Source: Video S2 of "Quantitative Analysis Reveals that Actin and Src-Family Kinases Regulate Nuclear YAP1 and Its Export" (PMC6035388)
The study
The authors use photobleaching and mathematical modelling to measure how the transcriptional regulator YAP1 moves, binds and shuttles between nucleus and cytoplasm in cultured mouse mammary fibroblasts, either normal (NF1) or carcinoma-associated (CAF1).

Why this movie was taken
It shows fluorescence recovery after photobleaching (FRAP) in the nucleus. Cells stably express YAP1 fused to the yellow fluorescent protein EYFP; signal reports where unbleached EYFP-YAP1 is. Top row: an NF1 cell; bottom row: a CAF1 cell. Left: greyscale; right: apparently the same images in pseudo-colour (no colour key given). The circle (white left, red right) appears to mark the bleached region, in the nucleus; regions were placed to avoid nucleoli. Confocal imaging, 63x objective. Three images were taken before a 2.9 s bleach at maximum laser power, then one every 60 ms. The printed clock runs from 0.00 to 17.79 s. Scale bar 4 µm. No drug treatment is mentioned.

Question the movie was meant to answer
After bleaching a spot in the nucleus, does EYFP-YAP1 fluorescence return there, how completely and how fast, and does this differ between NF1 and CAF1?

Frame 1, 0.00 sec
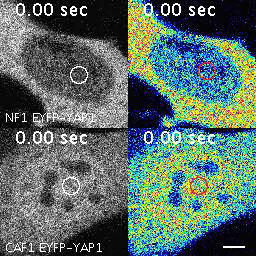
YAP1 in these fibroblasts is divided between cytoplasm and nucleus, and the two cells hold it in different balances. From other work, LATS kinases phosphorylate YAP1, which favours cytoplasmic retention and is needed for effective nuclear export (PMC8313864), while cytoskeletal tension and Src-family activity favour nuclear build-up. YAP1 has no DNA-binding domain, so in the nucleus it acts mainly by binding TEAD transcription factors on chromatin.

In the NF1 cell, the oval nucleus holds about half as much EYFP-YAP1 as the cytoplasm, so import and nuclear binding do not outweigh export and cytoplasmic retention. Two faint YAP1-poor areas, a broad one along one long edge and a small one just beside the circle, are probably nucleoli. In the CAF1 cell, the nucleoplasm is about a quarter brighter than the cytoplasm, so the large nucleus stands out only weakly, and several nucleoli that largely exclude YAP1 mark it best. This fits the more active YAP1 reported in carcinoma-associated fibroblasts, though one cell of each type cannot establish it.

This is the pre-bleach state: the marked nucleoplasm is about as bright as other nucleoplasm in both cells. Bleaching will destroy fluorescence there without removing the protein. Any return will then report unbleached YAP1 moving in, at a pace set by diffusion and by how long molecules stay bound to TEAD or other partners.

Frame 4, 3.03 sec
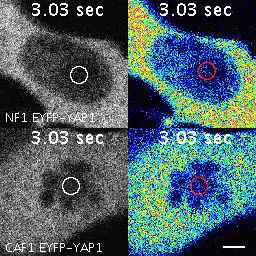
The bleach has destroyed EYFP fluorescence in the marked nucleoplasm of both cells, leaving roughly a quarter to 30% of the starting signal, and about 30% of the whole nuclear signal is gone in each. The loss reaches well beyond the circle, so much of the nuclear YAP1 was moving during the 2.9 s pulse: unbleached molecules entered the beam and lost their signal while bleached ones spread out. The paper's companion controls support this. Immobile H2B-GFP loses nearly everything inside the circle but keeps about 80-90% beyond 3-4 µm from its centre, so stray laser light explains only the inner halo, whereas free EGFP is dimmed evenly with no spot left. YAP1 lies between them, still missing about a third of its signal 4-5 µm out.

In the NF1 cell, the half of the nucleus around the circle has dimmed most, while the cytoplasm stays bright up to the nuclear edge. In the CAF1 cell, the nucleoplasm between the nucleoli is now nearly as dark as they are, grading outward into brighter nucleoplasm. YAP1 therefore mixes within each nucleus faster than it crosses nuclear pores. The deficits have a similar reach in both cells, so neither can be called more freely spreading from this. Recovery itself cannot yet be judged.

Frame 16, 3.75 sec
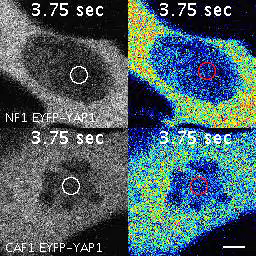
Unbleached YAP1 is already moving back into the bleached nucleoplasm of both cells, so part of the nuclear pool is mobile on a sub-second scale. Allowing for imaging loss, the NF1 spot has climbed from about 30% to 40% of its starting level, and the CAF1 spot from about 27% to 34%. In the CAF1 cell, the nucleoli begin to stand out again as separate darker bodies because they still largely exclude YAP1. In the NF1 cell, the circle itself has brightened, but the small patch beside it, already YAP1-poor before the pulse, stays dark.

The gain is paid for from within the nucleus: the nuclear total stays at about a third of the cytoplasmic level in the NF1 cell, with no net import visible. Diffusion interrupted by binding to TEAD or other partners would explain it; if nearly all YAP1 stayed bound for many seconds, the spot would have remained dark, as H2B-GFP does in the companion control.

Both spots are still far below distant nucleoplasm, so a slower, more often bound fraction remains possible. The NF1 spot has regained slightly more of its starting level, but over 0.7 s in one cell of each type this is not a reliable difference.

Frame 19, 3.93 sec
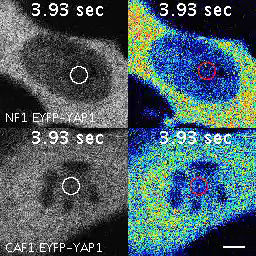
YAP1 is probably still redistributing through both nuclei, but 0.18 s adds little that rises clearly above frame-to-frame noise. In the CAF1 cell, the nucleoli are better outlined as the nucleoplasm between them refills. This fits unbleached YAP1 diffusing through the channels between them while remaining largely excluded from the nucleoli themselves. The marked spot holds only about 40% as much signal as the far side of the nucleus, so most of the deficit remains.

In the NF1 cell, the half of the nucleus containing the spot is also still strongly depleted, at little more than half the level of the far end, so mixing across the whole nucleus has a long way to go. A small dark patch persists just beside the circle; it was YAP1-poor before the pulse too, so it is probably a nucleolus, and part of the darkness there is structural. The nucleus remains well below the cytoplasm, giving no visible sign of net import. No difference in recovery rate between the cells can be read from this interval.

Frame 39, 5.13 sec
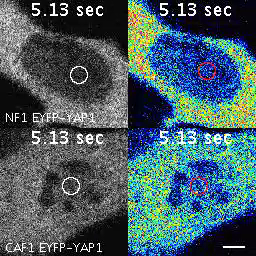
Unbleached YAP1 keeps evening out within both nuclei, more gradually than in the first moments after the bleach, as expected when diffusion flattens the gradient that drives it.

Relative to the far side of its nucleus, the CAF1 spot rises from about 42% to 54%, and the NF1 spot from about 51% to 61%. The spot and its immediate surroundings are therefore refilling together out of more distant nucleoplasm, which is itself losing signal, and neither nucleus is yet near an even distribution. In the CAF1 cell, the nucleoli stay dark and separate while the channels between them fill. In the NF1 cell, the small patch beside the circle stays about 45% darker than its surroundings over this second, as a nucleolus should; freely moving bleached YAP1 would have begun to disperse.

The NF1 nucleus as a whole shows no clear gain against its bright cytoplasm, so redistribution within the nucleus still outpaces visible import. A longer-bound YAP1 fraction remains possible, and neither cell can yet be called faster.

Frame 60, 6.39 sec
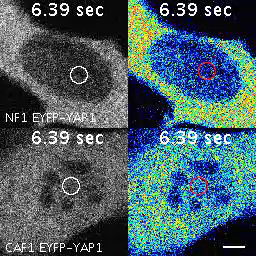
YAP1 continues to refill the marked nucleoplasm in both nuclei over this 1.3 s, although single frames are too noisy to show it well. The CAF1 spot rises from about 54% to 66% of the level at the far side of its nucleus, and the NF1 spot from about 61% to 70%, while those distant regions lose signal relative to the cytoplasm. The bleached molecules are thus spreading across the whole nucleus, which is 15 µm or more long and so takes several seconds to mix by diffusion.

In the CAF1 cell, the spot now roughly matches the nucleoplasm immediately around it, but that neighbourhood is depleted too; the nucleoli still exclude YAP1. Because refilling is unfinished, this does not rule out a sizeable pool held for some seconds on TEAD or other partners. In the NF1 cell, the half of the nucleus containing the spot is still about 30% dimmer than the far end, and the small patch beside the circle remains, probably a nucleolus.

The NF1 nucleus shows no rise toward its cytoplasm, so net import is not visible. The pulse destroyed part of a limited nuclear pool, so an incomplete return need not mean that YAP1 is immobile. Neither cell is securely faster.

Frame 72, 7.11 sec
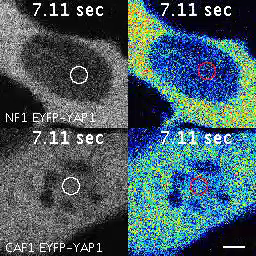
YAP1 shows little further net refilling of either spot over this 0.7 s; the changes at the spots are no larger than noise. About 4 s after the bleach most of the rapid refilling is over, but the nuclei are not yet mixed: both spots stand at only about two-thirds of the level on the far side of the nucleus. Slower exchange over these longer distances should still be under way.

In the CAF1 cell, the marked nucleoplasm stays level with its immediate surroundings, and both remain depleted compared with the outer nucleoplasm. The nucleoli keep their contrast on averaging, so a slightly less distinct outline is not evidence that YAP1 is entering them. Their lasting darkness, present before the pulse, shows exclusion rather than leftover bleaching.

In the NF1 cell, the half of the nucleus containing the spot is still clearly dimmer than the far end, and the nucleus remains far below its cytoplasm. Any import over these seconds is too small, or too closely balanced by export, to see. The cells still cannot be ranked by speed.

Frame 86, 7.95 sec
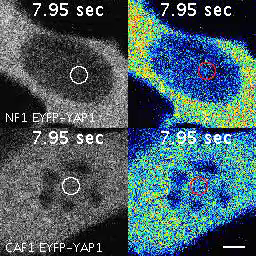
YAP1 refilling has slowed in both nuclei, and the small gains over this 0.84 s are close to the noise, but about 5 s after the bleach neither has reached an even distribution. Both spots hold about 70% of the signal found on the far side of their nucleus, so unbleached YAP1 should still be drifting toward them down a shallow gradient, with brief binding to TEAD or other partners on the way.

In the CAF1 cell, the nucleoli are distinct around marked nucleoplasm that is level with its immediate neighbourhood, and YAP1 remains largely excluded from them.

In the NF1 cell, the marked spot looks marginally brighter at the end, but no more than it flickers from frame to frame. The half of the nucleus around it is still more than a quarter dimmer than the far end. The steep drop from cytoplasm to nucleus persists, so any net import is still too slow to see. A slow recovery from longer-bound YAP1 could not be told by eye from this slow long-range mixing, and the cells still cannot be ranked.

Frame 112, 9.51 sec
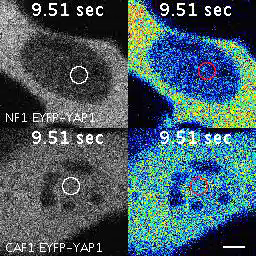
YAP1 is still slowly evening out in both nuclei over these 1.6 s, about 6.5 s after the bleach. Both spots rise from about 70% to 74% of the level on the far side of their nucleus, a gain too small to see between single frames. In the CAF1 cell, the nucleoplasm just outside the circle also gains while the distant nucleoplasm keeps losing signal relative to the cytoplasm, as expected if bleached and unbleached molecules are trading places across the whole nucleus.

In the CAF1 cell, the nucleoli keep their positions and still largely exclude YAP1. The refilled spot has therefore not simply drifted out of the circle.

In the NF1 cell, the small dark patch between the circle and the nearby nuclear edge keeps its place and contrast. It was there before the pulse, so a YAP1-excluding structure, probably a nucleolus, is much more plausible than noise or a bleached remnant. The cytoplasm-to-nucleus drop is undiminished, so pore transport is not visibly replenishing the bleached nuclear pool on this timescale.

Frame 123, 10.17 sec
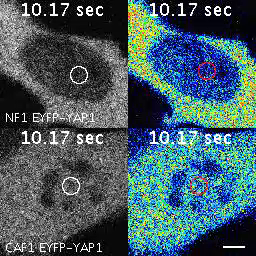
YAP1 shows no net redistribution that rises above noise in either nucleus over this 0.66 s. About 7 s after the bleach both spots hold about three-quarters of the signal on the far side of their nucleus, so slow long-range mixing is probably still going on, but too gradually to register over so short a time.

In the NF1 cell, the small dark patch between the circle and the nearby nuclear edge shows again in the same place, about 1.5-2 µm across and no fainter. Freely diffusing bleached YAP1 should have dispersed by now, and the patch was already dark before the pulse, so a small nucleolus is the best explanation. The cytoplasm still stands well above the nucleus, with no visible net import.

In the CAF1 cell, the marked nucleoplasm stays level with its immediate surroundings. The nucleoli vary in sharpness only within the usual noise, so YAP1 exclusion from them appears unchanged.

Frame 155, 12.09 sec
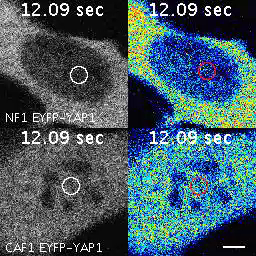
YAP1 continues its slow redistribution in both nuclei over these 1.9 s, to about 9 s after the bleach, though no single frame shows it. The NF1 spot rises from about 75% to 81% of the far-side level and the CAF1 spot from about 77% to 80%. This late creep fits bleached and unbleached molecules still mixing over the full length of the nucleus; release of YAP1 held for several seconds on TEAD or other partners would look similar, so the two cannot be separated here.

In the NF1 cell, the small dark patch between the circle and the nearby nuclear edge is still there. This continues to favour a fixed YAP1-poor structure, probably a nucleolus, over freely moving bleached YAP1. The nucleus as a whole stays at about a third of the cytoplasmic level, with no visible net import.

In the CAF1 cell, the nucleoli keep their arrangement and still largely exclude YAP1, while the marked nucleoplasm approaches the level of the outer nucleoplasm. The two cells still cannot be ranked by speed.

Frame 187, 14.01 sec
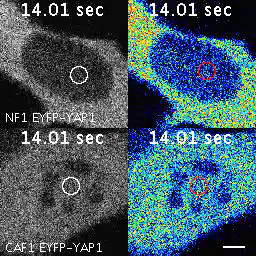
YAP1 redistribution is now very slow. Over these 1.9 s the NF1 spot shows no further gain, staying at about 80% of the level on the far side of its nucleus, so that cell appears to have reached a plateau. In the CAF1 cell, the spot still gains slightly, from about 80% to 85% of the far-side level, partly because the distant nucleoplasm goes on losing signal relative to the cytoplasm. Both are visible only on averaging; diffusion and brief binding presumably continue. Repeated imaging is also slowly bleaching the whole of each cell, which would mask any small absolute gain.

In the NF1 cell, the dark patch between the circle and the nearby nuclear edge flickers from frame to frame but keeps its average contrast, so it still fits a small nucleolus. The nucleus is no closer to its brighter cytoplasm, so net import is still not visible.

In the CAF1 cell, the nucleoli keep their places and still largely exclude YAP1.

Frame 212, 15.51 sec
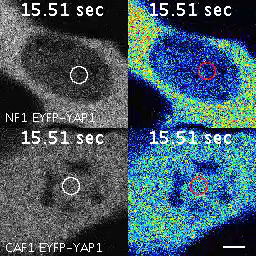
YAP1 shows no clear net redistribution in the NF1 nucleus over these 1.5 s, and in the CAF1 nucleus at most a slight further evening-out, about 12.5 s after the bleach. The patterns now mostly reflect where YAP1 can go and how it is partitioned, although both spots still sit 10-20% below the far side of their nucleus.

In the CAF1 cell, the marked nucleoplasm stays level with its surroundings. The small nucleolus nearest the spot looks fainter at the end, but it was distinct moments earlier, so this is noise rather than YAP1 entering it.

In the NF1 cell, the dark patch beside the circle, toward the nearby nuclear edge, keeps its average contrast, as a fixed structure such as a nucleolus should. The sharp drop from cytoplasm to nucleus persists: either import is slow, or export balances it, and a steady ratio cannot tell these apart.

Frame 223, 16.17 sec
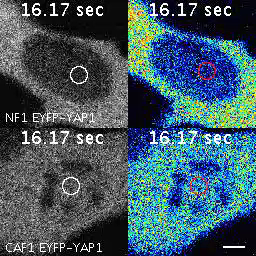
YAP1 shows no clear net redistribution in either nucleus over this 0.66 s, about 13 s after the bleach. Molecules presumably keep diffusing and binding briefly, without changing the overall pattern.

In the CAF1 cell, the nucleoli on either side of the marked nucleoplasm are well outlined again at the end, supporting the view that the fading at 15.51 s was noise and that YAP1 remains largely excluded from them. The marked nucleoplasm stays level with its surroundings.

In the NF1 cell, the patch between the circle and the nearby nuclear edge is clear mid-interval and then harder to pick out. Its flicker is too fast to read as YAP1 leaving and returning; a weak fixed structure seen through noise, probably a nucleolus, explains it. The nucleus stays well below its cytoplasm, with no visible net import.

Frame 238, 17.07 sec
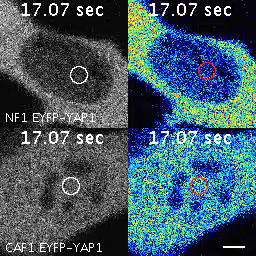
YAP1 shows no clear net redistribution in either nucleus over this 0.9 s, about 14 s after the bleach. Neither marked spot is visibly still gaining, although a small, slowly exchanging fraction could be hidden in the noise.

In the NF1 cell, the dark patch between the circle and the nearby nuclear edge is clear again at the end. Its return to the same place, and its presence before the pulse, fit a small nucleolus, since the bleach region was placed to avoid nucleoli, not their neighbourhood. The nucleus stays well below its cytoplasm, with no visible net import.

In the CAF1 cell, the nucleoli, including the small one nearest the cell edge, still largely exclude YAP1, while the marked nucleoplasm matches its immediate surroundings.

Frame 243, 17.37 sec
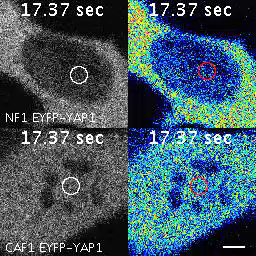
YAP1 shows no clear net redistribution in either nucleus over this 0.3 s, about 14 s after the bleach. Soon after the pulse, 0.7 s was enough for measurable refilling, so the stillness now fits pools that have largely evened out, in which molecules presumably go on diffusing and binding briefly.

In the CAF1 cell, the larger nucleoli still largely exclude YAP1, and the marked nucleoplasm stays level with its surroundings. The small nucleolus nearest the cell edge is sharp early in the interval and faint at the end, a flicker too fast and too small to mean that YAP1 is entering it.

In the NF1 cell, the patch between the circle and the nearby nuclear edge remains darker than its surroundings despite the noise, in keeping with a small nucleolus. The nucleus remains well below its cytoplasm, with no visible net import.

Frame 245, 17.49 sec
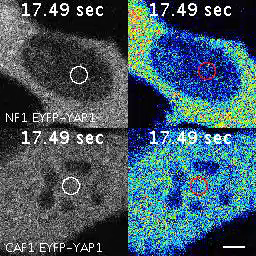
YAP1 shows no net redistribution in either nucleus over this 0.12 s, about 14.5 s after the bleach, which is expected if the mobile pools have largely evened out and molecules are mostly trading places.

In the CAF1 cell, the small nucleolus nearest the cell edge is well outlined again, and the one nearest the marked nucleoplasm has stayed dark. The return within two frames supports reading the fading at 17.37 s as noise, with YAP1 still largely excluded. The marked nucleoplasm between the nucleoli stays level with its surroundings.

In the NF1 cell, the dark patch between the circle and the nearby nuclear edge is still discernible among the noisy flecks of this dim nucleus, as a fixed nucleolus would be. The steep drop from cytoplasm to nucleus persists, with no visible net import.

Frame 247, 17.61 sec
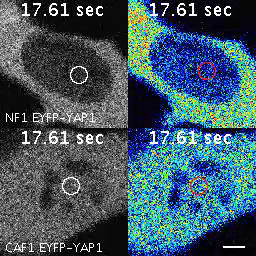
YAP1 shows no net redistribution in either nucleus over this 0.12 s, about 14.6 s after the bleach, as expected of pools that have largely evened out.

In the NF1 cell, the half of the nucleus containing the spot is still about 20-25% dimmer than the far end, more than the roughly 10% difference before the pulse, with the darkest part at the probable nucleolus between the circle and the nearby nuclear edge. The excess suggests that a small residue of bleached YAP1 has not spread evenly, through slow exchange with bound partners or simply unfinished mixing along the nucleus; single frames are too noisy to say more. The cytoplasm remains far brighter, with no visible net import.

In the CAF1 cell, the marked nucleoplasm stays level with its surroundings. The nucleoli waver in outline but keep their places, so YAP1 remains largely excluded from them.

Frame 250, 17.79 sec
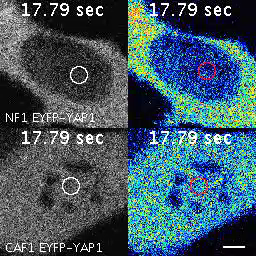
YAP1 shows no net redistribution in either nucleus over this last 0.18 s, so the movie ends, nearly 15 s after the bleach, with both nuclei almost but not perfectly evened out. In the CAF1 cell, the marked nucleoplasm stays level with its surroundings, and the nucleoli beside it still largely exclude YAP1. In the NF1 cell, the small dark patch between the circle and the nearby nuclear edge was there before the pulse and is probably a nucleolus; the nucleus is still far dimmer than the cytoplasm, with no visible net import.

Taken together, most nuclear YAP1 is mobile in both cells. The spots regained half of their total gain in roughly 1.5-2 s, then crept up until about 12 s or later as the far nucleoplasm lost signal, probably by diffusion slowed by binding to TEAD or other partners. The spots end at about 82% (NF1) and 88% (CAF1) of the far-side level, but at only about 65-70% of their starting level relative to cytoplasm, because the pulse used up about 30% of each nuclear pool and no net import replaced it. The CAF1 spot refilled somewhat more slowly, but the ranges overlap; one cell of each type cannot establish a difference, which needs normalised curves from many cells.

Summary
YAP1 shuttles between cytoplasm and nucleus, where, from other work, it acts mainly by binding TEAD on chromatin. Before the bleach (0.00 s), the NF1 nucleus held about half the EYFP-YAP1 level of its cytoplasm. The CAF1 nucleoplasm held about a quarter more than its cytoplasm, apart from nucleoli that largely excluded the protein.

At 3.03 s, just after the pulse, the spots kept roughly a quarter to 30% of their signal and the loss reached several micrometres beyond the circle, so molecules were moving during bleaching; stray laser light explains only the inner halo. Refilling was measurable by 3.75 s, and the spots gained half of their total recovery in about 1.5-2 s. By about 6.4 s they matched their immediate surroundings, but these were depleted too. Slow mixing across the whole nucleus continued: relative to the far side, the spots rose from about 30-34% at 3.03 s to about 66-70% at 6.4 s, 80% at 12 s and 82-88% at the end. The NF1 spot was flat after about 12 s; the CAF1 spot still crept up.

Nuclear totals, relative to cytoplasm, dropped by about 30% with the pulse and then stayed level in both cells, so refilling came from within the nucleus, with no visible net import. Cytoplasmic signal fell a further 10-15% by the end, probably from repeated imaging. A small dark patch beside the NF1 spot was present before the pulse and stayed fixed, so it is probably a nucleolus.

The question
The movie answers this partly. EYFP-YAP1 fluorescence does return to the bleached nucleoplasm in both cells: half of the gain within about 1.4 s (NF1) and 2.1 s (CAF1) of the first post-bleach frame at 3.03 s, then a slow tail to about 12 s or later.

Recovery reaches about 82% (NF1) and 88% (CAF1) of distant nucleoplasm, but only about 65-70% of the 0.00 s level after allowing for imaging loss. The shortfall is mostly explained by the fluorescence the pulse destroyed, so it does not demonstrate an immobile fraction, though a small slow one is possible. The CAF1 spot refilled somewhat more slowly, but the uncertainty ranges overlap (about 1.2-2.9 s and 2.1-2.7 s) and there is one cell of each type, so the movie establishes no NF1-CAF1 difference. Corrected, normalised curves from many cells are needed.

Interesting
1. Both nuclei stay depleted for nearly 15 s: the nucleus-to-cytoplasm ratio holds at about 0.34 in NF1 (0.48 before) and about 0.8 in CAF1 including nucleoli (1.10 before). Nuclear pores therefore limit YAP1 exchange far more than nuclear diffusion does. I am fairly confident, though bleaching of cytoplasm above and below the nucleus, a known caveat of nuclear bleaching (PMC8313864), or unequal imaging loss could hide slow import. Bleaching the whole nucleus and following it for minutes, with and without the export inhibitor leptomycin B, would test this.

2. The CAF1 cell holds relatively more nuclear YAP1. This could mean faster import, slower export or more nuclear binding. In a companion movie, the TEAD-binding mutant S94A is mainly cytoplasmic even in a CAF1 cell and the LATS-resistant 5SA mutant is nuclear; in HaCaT cells, 5SA leaves the nucleus more slowly (PMC8313864). Both TEAD binding and export are thus plausible causes. Nuclear-to-cytoplasmic ratios and transport rates in many cells would help separate them.

3. YAP1 moves at a pace between two companion controls: H2B-GFP shows no recovery over the movie, while free EGFP is already even at 3.03 s. Diffusion with binding stops fits, and in MCF10A cells YAP diffuses at about 3.6 µm²/s, with most DNA stops of 0.5-1 s and a minority of tens of seconds (PMC12293108). I am confident that most YAP1 is mobile, less so about binding, because slow mixing along a nucleus over 15 µm long gives a similar tail. Several bleach-spot sizes and matched S94A cells would separate diffusion from binding.

